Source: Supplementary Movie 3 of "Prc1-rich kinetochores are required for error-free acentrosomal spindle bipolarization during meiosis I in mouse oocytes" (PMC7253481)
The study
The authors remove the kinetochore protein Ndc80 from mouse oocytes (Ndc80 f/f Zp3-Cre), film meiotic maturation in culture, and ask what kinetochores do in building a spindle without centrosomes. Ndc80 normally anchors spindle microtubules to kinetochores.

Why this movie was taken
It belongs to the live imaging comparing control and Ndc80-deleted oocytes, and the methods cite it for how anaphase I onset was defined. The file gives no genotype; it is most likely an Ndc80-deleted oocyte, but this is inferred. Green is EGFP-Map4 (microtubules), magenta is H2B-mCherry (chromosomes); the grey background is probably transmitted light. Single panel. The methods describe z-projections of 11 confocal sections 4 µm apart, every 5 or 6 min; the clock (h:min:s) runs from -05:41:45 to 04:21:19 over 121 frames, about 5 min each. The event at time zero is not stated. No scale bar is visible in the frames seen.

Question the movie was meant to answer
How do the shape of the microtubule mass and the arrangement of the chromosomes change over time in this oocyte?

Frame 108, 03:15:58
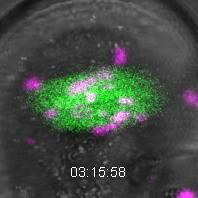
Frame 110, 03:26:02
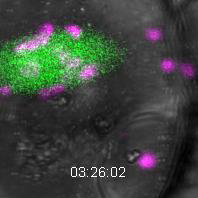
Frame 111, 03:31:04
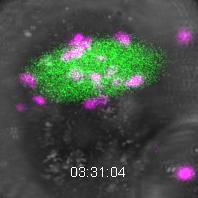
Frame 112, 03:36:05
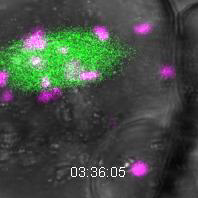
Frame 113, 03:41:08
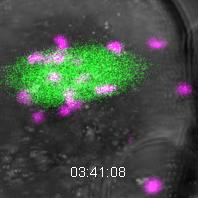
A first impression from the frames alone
A very small, dim chromatin body travels steadily from near the isolated chromatin to the spindle edge over about 70 minutes. Seen: a faint H2B spot, smaller and dimmer than the other bodies, lies near the inclusion-bearing chromatin at 03:10. It can be followed through most frames to 04:01, each time as far or farther from that chromatin and closer to the spindle, and a similar spot touches the spindle edge at 04:21. In the spindle's frame it crosses nearly one spindle width. Faint spots near the same chromatin at 02:35 to 02:40 may be the same object, but that link is weak. Most other outlying bodies wander or stay put, so a persistent one-way approach is unusual here. Inference: long-range lateral capture by dynein or sparse microtubules, actin-based transport, or slow cytoplasmic flow. Its size suggests a single chromatid or fragment, or a chromosome out of focus. Earlier notes recorded only the last step.

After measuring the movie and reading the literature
Tiny chromatin spot drifts to the egg's spindle
In one mouse egg cell lacking the kinetochore protein Ndc80, one faint chromatin body, smaller than an ordinary chromosome, is first seen well away from the second-division spindle and over about 50 minutes comes to touch it in the projected image, with setbacks and by unknown means.

Mouse oocytes without Ndc80 scatter their chromosomes in the first division, and some stay outside the compact second-division spindle that follows. The first reader noted a faint chromatin body that seemed to travel steadily from beside an isolated chromatin mass to that spindle.

What cannot be tested comes first. There is one body in one oocyte, only projections are available, and nothing was perturbed. The granule test for flow was too weak to decide, and no other opened movie covers an independent Ndc80-deleted oocyte long enough.

The body is real. It is seen in frames 106-120 and probably 121, and again in Supplementary Movie 1, whose panel labelled Ndc80 f/f Zp3-Cre is the same oocyte with a wider view. That also settles the genotype. The body is narrower than ordinary ones (sigma 2.7-4.1 against 3.9-5.3 pixels) and carries about a tenth to a fifth of their displayed signal. Ordinary chromosomes also dim near the stack edge but stay broad. A spot of similar strength remains on the spindle in frames 121-124. It may be a chromatid, a fragment or a small chromosome partly out of focus. In the one fixed egg shown in slices, off-spindle bodies carried four, four and two kinetochores, the dimmest two, which does not favour a fragment.

The path is not steady. There is no approach in frames 106-111, then net approach with a setback, from 58 pixels to contact at 121, about 4.6 pixels per frame. If the spot in frames 100-105 is the same body, it had come within 22 pixels and withdrawn, and the whole automatic track gains only 13 pixels. Its separation from the isolated chromatin is exaggerated because that chromatin recedes.

Is approach unusual? Of eight off-spindle tracks lasting at least 13 frames, two approach, this body and another small one; none of six full-sized bodies does. A third, short, small track moves away. This supports the reader's contrast, and argues against flow carrying everything, but the numbers are too few to link size and approach. Local flow, oocyte rolling and active capture stay open.

The paper describes chromosomes falling off and aneuploid eggs; I found no return described. The nearest opened paper reports small acentric fragments not retained in the spindle after breakage at loxP sites in Plk4-overexpressing oocytes. What is left as new is a single projected track, a modest curiosity.

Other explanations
1. Ordinary chromosome dimmed at the edge of the z-stack (about 0.15 as the whole explanation). For: ordinary bodies dim to 9-12k in frames 88 and 93 and recover; the spot roughly doubles in brightness on the way; fixed egg shows a dim off-spindle body with two kinetochores. Against: defocused bodies are broad (sigma 5.6-5.8); the spot is narrow and stays small on the spindle.
2. Passive carriage by flow, spindle movement or rolling (about 0.4 as main mover; compatible with the best explanation). For: spindle and inclusion-bearing chromatin both shift, granules rearrange. Against: 0 of 6 long full-sized tracks approach, so carriage would have to be local; in frames 120-121 a granule cluster does not follow the spot (by eye). Granule correlation mostly too weak.
3. Active capture by dynein, sparse microtubules or actin (about 0.2). For: net approach and overlap; two small bodies approach. Against: halting and reversing path, no visible Map4 link, no perturbation.
4. Different spots joined into one track (about 0.2). For: several dim bodies, large jumps, 120-121 link not proven. Against: similar width and signal throughout.
5. Noise or compression artefact (below 0.02): present in two separately encoded movies.

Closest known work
Nearest opened: PMC6168266 (passages): Plk4-overexpressing mouse oocytes break bivalents near recombined loxP sites; small acentric fragments are not retained in the spindle, a large acentric fragment lay near the plate in two thirds of oocytes. Same: small chromatin pieces on or off a mouse oocyte spindle in a floxed Cre line. Differs: different gene, fragments identified by centromere content, breakage in meiosis I; no approach seen in the passages I read.
PMC7253481 (source, passages): same oocyte; reports loss from the spindle, not return.
PMC10014578, PMC6080919 (search abstracts only): actin gathers chromosomes for capture after nuclear envelope breakdown in human/porcine and starfish oocytes; other stage and species.
PMC4608789 (search abstract only): Drosophila oocytes lacking NDC80 and SPC105R start spindle assembly by kinetochore-independent contacts; not about stray bodies.
Left as new: one projected track of a small body coming into contact with an MII spindle without Ndc80.

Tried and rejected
Noise or compression artefact: rejected. Purely defocused chromosome: less likely from width, not excluded. One-way approach from frame 107: rejected. My earlier statement that other outlying bodies generally approach: withdrawn after tracking them; 0 of 6 long full-sized tracks do, though a full-sized body makes a short move from 26 to 7 px in frames 107-108. Granule correlation as a flow test: inconclusive. First peak list in Movie 1 was spoiled by a bright frame border and redone with a mask.

